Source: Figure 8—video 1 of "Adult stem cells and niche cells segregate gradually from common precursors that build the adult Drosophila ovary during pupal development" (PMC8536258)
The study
The authors use lineage tracing, fixed samples and live imaging of pupal ovaries to ask where the somatic cells of the adult ovary come from: escort cells, follicle stem cells and follicle cells.

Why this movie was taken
It follows single somatic cells in one germarium of an isolated live ovary, starting about 40 h after puparium formation. Intermingled cells (ICs) are somatic cells interspersed with germline cysts; extra-germarial crown (EGC) cells lie beyond the most posterior cyst, with the stalk further posterior. Heat-shock-induced recombination made multicolor clones in animals carrying ubi-GFP and His2Av-RFP: cells may lose RFP (green), GFP (red) or both (no color), while cells with both look yellow to orange. Colors show clone identity, not cell type. Single panel of z-projections; printed clock in h:min, 00:00 to 11:15. White arrow: a green IC; red arrowhead: a red cell; magenta arrow: a green EGC cell; white arrowheads: other cells of interest. No scale bar in the frames.

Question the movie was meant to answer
How do individual somatic cells in different regions behave over time, and how do their positions relate to the most posterior germline cyst?

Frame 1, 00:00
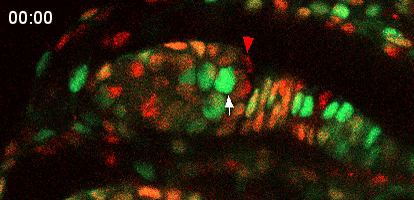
This pupal germarium is still a compact chamber of germline cysts with somatic intermingled cells (ICs) among them, leading posteriorly into the extra-germarial crown (EGC) and then the stalk. In the adult, escort cells line the anterior germarium and help cysts mature and move on, while follicle stem cells farther back supply the follicle cells that enclose each cyst. The movie asks how the pupal precursors reach such positions: does a somatic cell hold its place, travel with the posterior-most cyst, or get overtaken by it?

Recombination has given cells heritable labels, so a cell that kept only GFP or only His2Av-RFP stands out among neighbours carrying both; the label marks lineage, not fate. At the start, the marked GFP-only IC lies within the posterior germarium, and the marked RFP-only cell sits at its posterior margin. Just beyond, nuclei narrow abruptly and stack across the tissue's long axis, suggesting tightly packed, flattened cells in the EGC and proximal stalk. No cyst is evidently budding into this column. Germline has no dedicated marker here, so the edge of the last cyst must be inferred from the arrangement of nuclei, and in a projection cells at different depths can appear adjacent.

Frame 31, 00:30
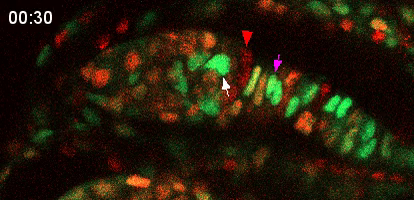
Over this half hour the somatic cells at the germarium's rear jostle and change shape but keep their order along the axis: the marked GFP-only IC remains anterior to the RFP-only cell, which stays at the boundary with the stacked EGC cells. The IC shifts toward one side of the germarium, and its profile goes from rounded to a wedge tapering anteriorly. Probably it is adjusting to the space between cysts, though tilting of the nucleus would look similar. Neither cell has clearly been overtaken by a cyst.

A GFP-only EGC cell is now marked a few nuclei behind the boundary, where two flattened GFP-only profiles lie side by side. A single such profile was evident there 15 minutes earlier, but no mitotic figure is visible. Many nuclei elsewhere also appear or vanish, so a change in sampled depth or tissue rotation is likelier than division or migration.

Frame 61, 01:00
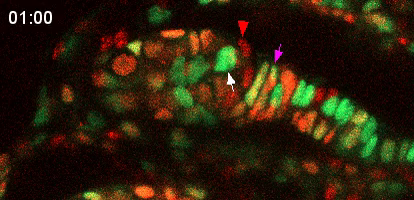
The EGC stays a tightly packed stack while the germarium's rear reshuffles locally, and no cyst has evidently moved past a marked cell. The GFP-only IC rounds up from its wedge and ends nearer the RFP-only cell, though still anterior to the stacked nuclei. Its changing shape probably reflects squeezing between cysts, or simply tilting.

The long RFP-only profile treated earlier as one cell now resolves into two nuclei, one above the other along the posterior margin. They were probably two neighbours overlapping before; no condensed mitotic figure supports a division. The outer, marked one now lies beside the IC at the germarium wall, slightly farther from the EGC.

In the EGC, the first flattened nucleus spans more of the column, and the marked GFP-only profiles become interleaved with neighbours carrying both labels. That could be intercalation, in which cells slide between one another, but altered overlap in the projection could produce the same picture.

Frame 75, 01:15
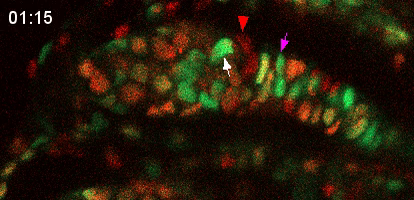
The somatic cells keep their anterior-to-posterior order while the EGC reshuffles locally. The GFP-only IC stays at the germarium wall, again broad on its outer side. The paired RFP-only cells still separate it from the EGC, whose marked cell now lies slightly farther from it. So small a shift could reflect tissue flexing, and no cyst has clearly passed either cell.

In the EGC, the marked GFP-only profile now spans much of the column as two lobes joined at a waist, where a dual-labelled neighbour had overlapped its outer part. It may be one long, flattened nucleus or two sister cells end to end. The interleaving at 01:00 therefore looks more like overlap than intercalation. Farther back, a bright GFP-only pair gives way to dimmer, mixed-label nuclei, probably through a change in sampled depth.

Division can be judged here even without labelled histone. In another germarium filmed for this study, a dividing somatic cell loses its nuclear GFP into the cytoplasm and regains it afterwards. Both lobes here keep their GFP concentrated, so neither is in mitosis at this moment.

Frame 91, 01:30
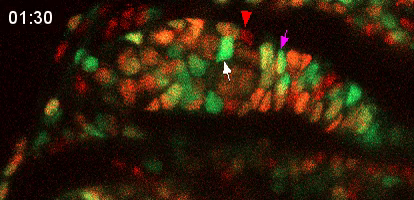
The marked somatic cells hold their order along the axis while the view of the tissue around them changes sharply. Nuclei appear or brighten throughout the germarium within 15 minutes, too many at once for division or migration, so a change in sampled depth is the likely cause.

The GFP-only IC narrows but barely moves along the axis. A dual-labelled nucleus now lies outside it, so it may sit slightly inside the wall rather than against it, as I described earlier. The marked RFP-only cell persists as a small nucleus at the wall, while its inner partner is no longer distinct. Large, dim, rounded nuclei now show between the IC and the EGC. They could belong to the posterior-most cyst, which would put the IC beside or anterior to that cyst, but no germline marker confirms this.

In the EGC, the two GFP-only lobes now look separate and offset along the axis, favouring two cells over one long nucleus. Whether they are sisters remains unknown.

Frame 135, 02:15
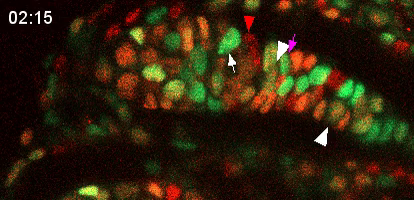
A somatic cell far back in the EGC, toward the stalk, appears to enter mitosis, while the marked cells farther forward keep their axial order and no cyst evidently passes them. This newly marked dual-labelled cell is a long, oblique nucleus at 01:45 and 02:00. By 02:15 it has rounded up and its GFP has dimmed and spread beyond the histone, as expected when the nuclear envelope breaks down. A second dual-labelled cell, just anterior to the marked GFP-only EGC cell, is also singled out at 02:15.

The GFP-only IC moves more across the germarium than along it: it flattens crosswise by 01:45, then rounds up nearer the wall by 02:00 and tilts by 02:15. Such shape changes fit a pliable cell working between cysts, though rotation could contribute. The RFP-only cell stays behind the IC, and its inner partner is again visible, so its earlier disappearance was probably optical.

In the EGC, the outer marked GFP-only nucleus persists while the inner one dims and then brightens, strengthening the case for two cells at different depths. Several other GFP-only nuclei brighten together at 02:15, which also favours a depth change.

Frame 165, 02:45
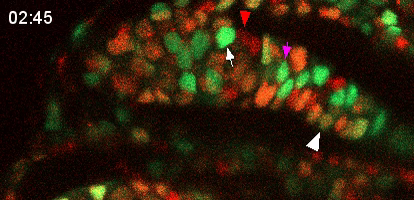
The somatic cell toward the stalk divides. By 02:30 its GFP fills a round cell evenly, and two compact clumps of histone lie on opposite sides of it, which fits separated chromosomes; by 02:45 GFP begins to concentrate again around at least one of them. In the EGC, a second cell probably passes through mitosis too. Just anterior to the marked GFP-only cell, an irregular, condensed clump of histone sits in evenly spread GFP at 02:30, where a dual-labelled nucleus had been. Its daughters are not resolved at 02:45. EGC and proximal stalk are therefore adding cells, not only rearranging them.

Nearer the germarium, the GFP-only IC narrows crosswise and then rounds up, but its small anterior shift is shared by the first EGC nuclei, so the gap between them stays nearly constant. The RFP-only cell remains between them, and the dim, large nuclei that may belong to the last cyst show no clear advance past either cell.

The marked GFP-only EGC cell moves from the outer side toward the middle of the column, closer to its GFP-only neighbour, although tissue tilt could contribute. Two GFP-only nuclei just posterior merge at 02:30 and separate by 02:45 without losing nuclear GFP, which fits passing overlap rather than division.

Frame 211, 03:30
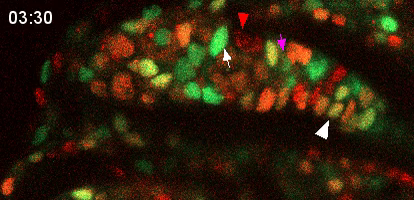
The division toward the stalk is complete. At 03:00 two small, rounded nuclei carrying both labels lie where the single cell had been, and by 03:15 both are bright with nuclear GFP again. They remain close neighbours at 03:30. Since the first spread of GFP at 02:15, this cell took roughly 45 minutes to pass through mitosis and rebuild two nuclei.

The marked GFP-only IC starts round, broadens by 03:15, then becomes a long oval reaching inward from the wall. Over the same period its distance to the first flattened EGC nucleus grows gradually, so the nearly constant gap I described at 02:45 no longer holds. The RFP-only cells and the large, dim nuclei of the possible last cyst still lie in that gap. One guess is that the cyst is taking up more space there while the IC elongates between it and a group of large, dim GFP-only nuclei just anterior, possibly a second cyst; tissue tilt could also contribute.

In the EGC, the marked GFP-only cell dims with its neighbours, probably leaving the sampled depth. No cyst clearly passes a marked cell.

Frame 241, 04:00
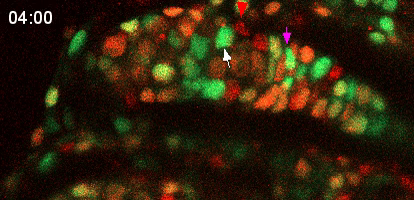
An EGC cell splits its chromosomes at 03:45, in the clearest somatic division so far. A single RFP-only nucleus at 03:30 is replaced by two small, very bright, parallel blocks of histone facing each other across the column, as in late anaphase or telophase. By 04:00 the daughters cannot be told from their neighbours.

The germarium's order along the axis holds. The marked GFP-only IC broadens by 03:45, then becomes compact and rounded near the wall, so its earlier stretch inward was temporary. Its distance to the first flattened EGC nucleus barely changes in this half hour.

The two RFP-only cells part by 04:00: the marked one sits farther out at the wall, close behind the IC, while its partner lies against the EGC. The marked RFP-only cell is now nearly twice as far from the marked EGC cell as at 00:30. Large, dim, rounded nuclei fill that space right up to the EGC, so the suspected last cyst is probably moving past it, though without a germline marker this remains an inference.

The marked GFP-only EGC cell brightens again as a narrow, flattened nucleus, supporting my view that it had only left the sampled depth.

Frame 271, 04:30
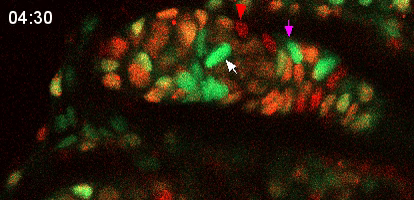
The marked GFP-only IC leaves its place near the wall and moves into the germarium, probably squeezing between two cysts. Its rounded nucleus first draws out an inward taper at 04:15, then by 04:30 becomes a slim, oblique rod lying deeper and slightly more anterior. That sequence fits a nucleus being pulled through a narrow space better than tilting alone, although the sampled depth also changes. The marked RFP-only cell barely moves at the wall, so the IC's shift is not simply whole-tissue drift.

The gap between the IC and the first flattened EGC nucleus widens again, partly because that nucleus lies farther back. Large, dim nuclei still fill the gap, so the suspected last cyst remains posterior to the IC, with no clear overtaking. The inner RFP-only cell flattens obliquely and keeps to the EGC side, parting further from its marked neighbour.

In the EGC, the marked GFP-only cell tilts and shifts outward but keeps its place in the stack. Its inner GFP-only neighbour fades while RFP-only nuclei emerge farther back, most likely from the depth change.

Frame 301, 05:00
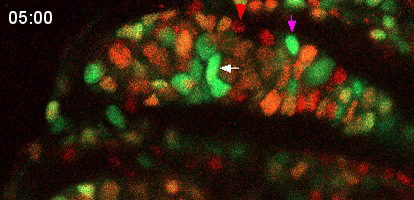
The marked GFP-only IC continues inward and turns across the germarium, supporting the idea that it is squeezing between two cysts. By 04:45 its oblique nucleus stands nearly upright and meets the GFP-only nucleus near the opposite wall. By 05:00 the two form a continuous curve, hollow toward the posterior, in front of the large, dim nuclei of the suspected last cyst. They probably wrap that cyst's anterior face. They were separate at 04:30, so this looks like two cells touching or overlapping rather than one long nucleus.

The IC's distance to the EGC hardly changes, so most of its motion is across the tissue and no cyst overtakes it. The marked RFP-only cell stays at the wall but dims, while its former partner rounds up near the EGC.

In the EGC, the marked GFP-only cell shortens into a compact oval at the outer edge. A dual-labelled neighbour lengthens inward beside it, suggesting local rearrangement, although tilt could contribute.

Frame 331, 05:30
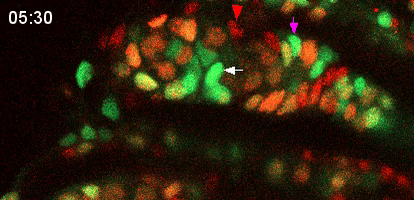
The marked GFP-only IC stops its inward move and settles in front of the suspected last cyst, probably now lodged between that cyst and the one anterior to it. Its nucleus stays upright at 05:15, then thickens and leans by 05:30. The GFP-only neighbour stays in contact throughout, so the two still cup the front of the large, dim nuclei. Persistent contact favours real adjacency over chance overlap, though depth remains uncertain. The IC keeps nearly the same distance from the EGC, and no cyst overtakes it.

The marked RFP-only cell brightens again at the wall, so its dimming was probably a depth effect. It holds its distance from the IC while its former partner flattens against the EGC and shifts back with it, further separating these once-adjacent cells. The partner, not the marked cell, is doing most of the moving.

In the EGC, the dual-labelled cell that had lengthened inward becomes compact, so that stretch was transient. A narrow dual-labelled nucleus appears just anterior to the marked GFP-only cell, and RFP-only nuclei farther back form an oblique file; abrupt changes in many other nuclei suggest a depth shift contributes.

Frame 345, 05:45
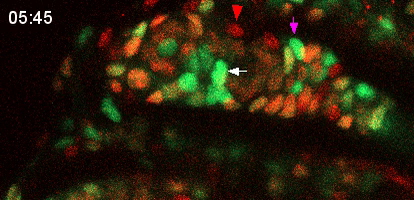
The marked GFP-only IC stays lodged between the suspected last cyst and the one anterior to it, as its inward movement has now paused for half an hour. Its nucleus straightens into a narrow upright profile and still touches its GFP-only neighbour, but the cup they formed around the cyst's front is less obvious. Probably the nuclei are adjusting to pressure from the cysts on either side, although tilt could do the same. The IC sits very slightly nearer the EGC, too small a shift to call posterior migration, and the large, dim nuclei still fill the gap without passing it.

The marked RFP-only cell holds its place at the wall, and its former partner rounds up beside the EGC.

In the EGC, the marked GFP-only cell tilts but keeps its narrow dual-labelled neighbour just anterior, which supports a real, stable adjacency. The oblique RFP-only file farther back breaks up while other nuclei appear in the column's interior; with equally abrupt changes in the anterior germarium, a depth shift is likelier than dispersal of those cells.

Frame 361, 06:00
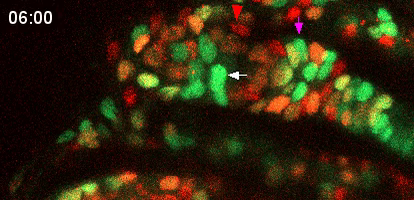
The marked GFP-only IC stays wedged in front of the suspected last cyst, and it and its GFP-only neighbour now line up as one slim, slightly bent rod across the germarium. A faint waist suggests two nuclei end to end, though the frame alone cannot exclude one long nucleus. The neighbour's broad base has narrowed, as if both were flattened in the cleft between cysts; tilt could contribute.

Just anterior, a rounded GFP-only nucleus gives way to one lying along the wall, probably the same cell flattening against a cyst, but many anterior nuclei change at once, so depth is also shifting.

The IC barely moves along the axis while both RFP-only cells and the marked EGC cell sit slightly farther posterior. The gap thus widens a little, with large, dim nuclei still in it and no overtaking. In the EGC, the narrow dual-labelled neighbour moves outward and overlaps the marked GFP-only cell, so their adjacency persists, while several GFP-only nuclei brighten inside the column, most likely entering the sampled depth.

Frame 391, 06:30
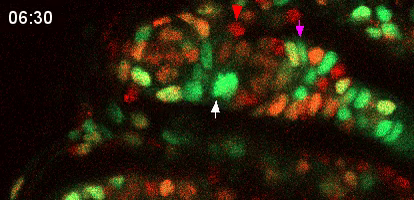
The marked GFP-only IC leaves its stretched state in the cleft and rounds up, now near the wall opposite the one it started beside. By 06:15 the slim rod has become a broad profile with a dimmer outer fringe, and by 06:30 a compact, tilted oval. Its GFP-only neighbour is no longer separate. The merged profile covers roughly one and a half to two times the area the IC usually had earlier, so the two nuclei probably overlap; a single flattened nucleus that was edge-on in the cleft and has turned its face to view is the other possibility. Relaxing after a squeeze between cysts could produce either. Mitosis is unlikely: dividing cells here let their nuclear GFP spread through the cell, whereas this profile stays as bright and sharply bounded as before.

The IC edges posteriorly more than the EGC does, slightly closing the gap. Dim nuclei now lie level with it as well as behind, but no overtaking is clear.

Anteriorly, flattened nuclei ring a rounded group of dim nuclei, probably somatic cells lining a cyst. GFP-only nuclei narrow along its posterior face, so those I suggested at 03:30 might form a second cyst may instead be lining cells. In the EGC, the marked GFP-only cell slims but stays beside its dual-labelled neighbour.

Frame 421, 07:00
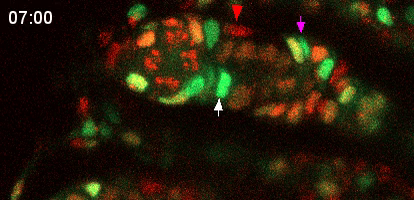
The germline cyst anterior to the marked IC enters mitosis, with its cells in step. At 06:45 its His2Av-RFP still fills large, rounded nuclei; by 07:00 the histone is packed into several bright bars and clumps, probably metaphase plates seen edge-on or tilted, and GFP has spread evenly through the cyst instead of marking nuclei. Germline cysts form by four synchronized divisions with incomplete cytokinesis (PMC13291918), so their cells share cytoplasm, which explains such synchrony. This is the strongest evidence so far that this rounded group is one cyst. The nuclei of the suspected last cyst stay diffuse, consistent with a separate cyst that is in another phase or has finished dividing.

Somatic cells keep lining the dividing cyst: a dual-labelled nucleus thins into a crescent along the wall by 06:45, and the neighbouring GFP-only nucleus then elongates to continue the curve.

The marked IC becomes broad and lobed, then a narrow rod in the cleft, with about half the earlier area. Its GFP stays concentrated at both times, so division is unlikely; an overlapping neighbour probably separated in depth, or the nucleus turned edge-on. The RFP-only cell flattens along the wall, the marked EGC cell keeps its dual-labelled neighbour, and no overtaking occurs.

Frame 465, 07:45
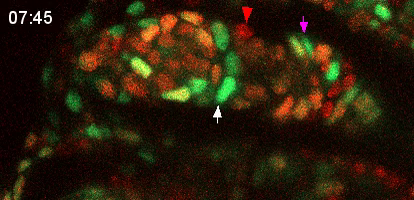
The cyst anterior to the marked IC completes its mitosis. Its histone stays packed in bars and clumps at 07:15, but by 07:30 smaller, dimmer, rounded nuclei fill the same space, and they remain diffuse at 07:45. Chromosome separation fell between frames, but the near-simultaneous return to diffuse chromatin indicates a synchronous exit, with condensation lasting roughly 15 to 45 minutes. There appear to be more nuclei, as division predicts, but many somatic nuclei also emerge around the cyst, so a depth shift prevents a reliable count.

The GFP-only IC broadens, then slims into an oblique rod, still lodged behind this cyst. By 07:45 a dimmer GFP-only nucleus lies just inward of it, and another sits near the opposite wall. Together they probably partition the two cysts, and the separate inner nucleus again favours two cells over the single rod considered at 06:30.

The RFP-only cell rounds up at the wall, the marked EGC cell keeps its dual-labelled neighbour, and no overtaking is evident.

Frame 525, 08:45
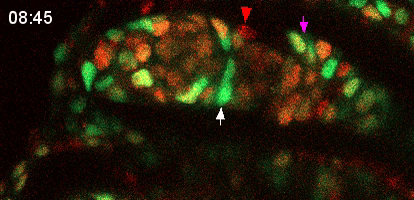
The GFP-only somatic cells behind the recently divided cyst now form a partition across the germarium, separating it from the suspected last cyst. By 08:00 three nuclei line up from wall to wall. The marked IC stays at one end, rounding into a broad wedge by 08:15, and at 08:30 a clear gap separates it from its inner neighbour. They meet again as one tapered profile at 08:45, so such joined shapes here are best read as two touching or overlapping cells; the single-rod alternative I kept open at 06:30 now looks unlikely.

The anterior cyst's chromatin stays diffuse, consistent with interphase after its synchronous mitosis. At its rear corner, a dual-labelled lining cell and a GFP-only neighbour come to overlap obliquely, probably following the cyst's curve.

The IC barely moves along the axis, and the RFP-only cell and large, dim nuclei remain posterior to it. The marked EGC cell thins and dims beside its dual-labelled neighbour. RFP-bearing nuclei emerging inside the EGC at 08:45 more likely reflect depth than invasion, and no overtaking is evident.

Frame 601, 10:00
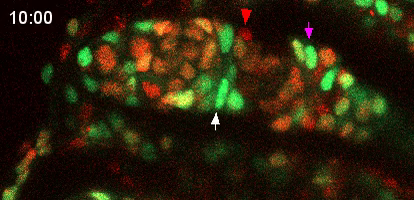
The GFP-only somatic cells hold their partition between the two suspected cysts for another 75 minutes. Three nuclei stay lined up from wall to wall, the middle one thinning and dimming by 10:00, which suggests a fairly stable sheet of cells fitted into the cleft. The marked IC keeps its end of it, broadening at 09:15 and then slimming into an oblique rod.

A second GFP-only nucleus gradually emerges just behind the IC: a bulge on its posterior side from 09:15 becomes a separate rounded nucleus by 10:00. It is probably a neighbour sliding out from under the IC or entering the sampled depth, perhaps the cell that touched the IC from 04:45 to 06:00. A fresh division of the IC is unlikely, because the IC's GFP stays concentrated in a compact nucleus in every frame, whereas dividing somatic cells here lose nuclear GFP for about half an hour.

The RFP-only cell remains at the wall just behind the partition, and the dim nuclei of the suspected last cyst stay posterior to the IC, so no overtaking is evident. In the EGC, the marked cell brightens again behind its dual-labelled neighbour, so its earlier dimming was probably a depth effect.

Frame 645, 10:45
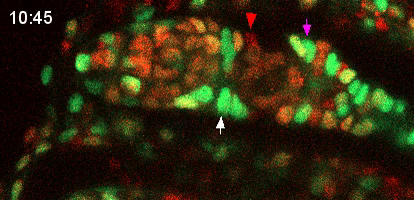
The GFP-only somatic cells keep the two suspected cysts partitioned while adjusting their contacts within the cleft. The middle nucleus touches the marked IC at 10:15, and all three line up from wall to wall at 10:30. By 10:45 the middle one has merged with the far-wall nucleus into a long, tapered profile, leaving a gap beside the now shorter, broader IC. Neighbours probably slide or overlap as cysts press on them, though tilt could contribute.

The second GFP-only nucleus stays against the IC's posterior side throughout, so it is a persistent neighbour; its origin remains unresolved. The IC barely moves along the axis, the RFP-only cell stays at the wall behind the partition, and the last cyst's dim nuclei remain posterior, so no overtaking is evident.

The anterior cyst's chromatin stays diffuse. In the EGC, the marked cell remains paired with its dual-labelled neighbour, while GFP-only nuclei appearing together farther back at 10:45 probably entered the sampled depth.

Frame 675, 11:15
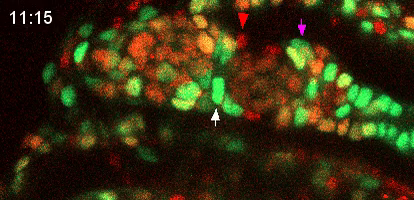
The marked GFP-only IC pulls away from the wall into the cleft between the two suspected cysts. Its broad nucleus tilts inward by 11:00, then stands as a slim rod by 11:15. The GFP-only neighbour behind it stays at the wall and parts from it, so these are two cells, their relation still unknown. The far-wall nucleus shortens, leaving the partition more broken, partly because the sampled depth shifts.

The RFP-only cell becomes compact and shifts anteriorly in step with the IC, so the spacing between them is unchanged; the marked EGC cell shifts the same way by a little less. The RFP-only cell ends by the partition, at the last cyst's front corner. Since it began against the EGC and dim, rounded nuclei now fill the long gap behind it, the cyst has probably passed it. That passage was slow and mostly early: its distance from the marked EGC cell about doubled between 00:30 and 06:00 and has changed little since.

The marked EGC cell dims beneath its dual-labelled neighbour but remains near the cyst's posterior edge. Thus, over 11 hours, the IC ends anterior to the cyst, the EGC cell posterior, and the boundary cell has probably changed sides.

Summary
This pupal germarium builds its adult layout as germline cysts and somatic cells shift relative to each other. At 00:00, the GFP-only IC and the RFP-only cell lie close to the EGC, a stack of flattened nuclei. By 02:15, large, dim, rounded nuclei, probably the last cyst, occupy the space behind the IC. That space lengthens until about 06:00, then changes little, as the cyst probably grows or advances into the EGC region.

The IC mostly moves across the tissue, squeezing inward from one wall at 04:30–05:00 and lying near the opposite wall by 06:30. From about 08:00, it helps form a GFP-only partition between two cysts, which loosens by 11:15. The RFP-only cell stays at the wall and ends near the last cyst's front corner. The marked EGC cell ends beside a dual-labelled neighbour, near the cyst's posterior edge.

Cells also divide. A dual-labelled cell toward the stalk divides at 02:15–03:00, an EGC cell at 03:45, and probably another EGC cell at 02:30. The cyst anterior to the IC goes through a synchronous mitosis at 07:00–07:15, with diffuse chromatin again by 07:30.

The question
The movie answers this partly. Somatic cells do not travel as one block with the last cyst. The IC and RFP-only cell keep a steady axial spacing after the first hour, while the distance from the RFP-only cell to the marked EGC cell about doubles between 00:30 and 06:00, then levels off. The RFP-only cell starts against the EGC and ends anterior to most of the cyst, so the cyst probably passed it, mostly in the first six hours. The IC ends anterior to the cyst, but little room for a cyst is evident behind it at 00:00, so it may also have been passed early. The EGC cell is not clearly overtaken. Projection, shifting depth and absent germline and fate markers limit certainty; adult fates are not shown.

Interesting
1. The EGC may be opening around the cyst. Nuclei stacked across the column at 00:00 lie largely along both walls by 07:00 and 11:15, with dim nuclei between them. In other work, the most posterior cyst moves into the EGC and stalk at about 56 h and cells there form a monolayer around it (PMC13291918), so this may be an early step. Confidence is moderate, because depth shifts. Membrane and Vasa reporters, imaged in 3D, would test it.

2. Two adjoining RFP-only cells separate by 05:00, one near the cyst's front and the other toward the EGC. Neighbouring precursors may thus reach different domains, perhaps through small differences in adhesion or cyst contact. Confidence is moderate for separation, low for cause. Photoconverting neighbours and tracing them to adulthood, with mosaic cadherin knockdown, would test it.

3. The anterior cyst divides synchronously while the last cyst's chromatin stays diffuse. The last cyst may be past its mitoses: at 48 h a single 16-cell cyst occupies the most posterior position (PMC13291918). Confidence is high for synchrony, low for staging here. Germline-specific histone, fusome staining and cell counts in 3D would test it.

4. The clear somatic divisions all lie posterior to the last cyst, and nuclear GFP never disperses in the marked IC. The EGC and stalk may thus add cells while ICs between cysts divide less, but three events in a shifting depth are too few to tell. Mitotic counts by region would test it.

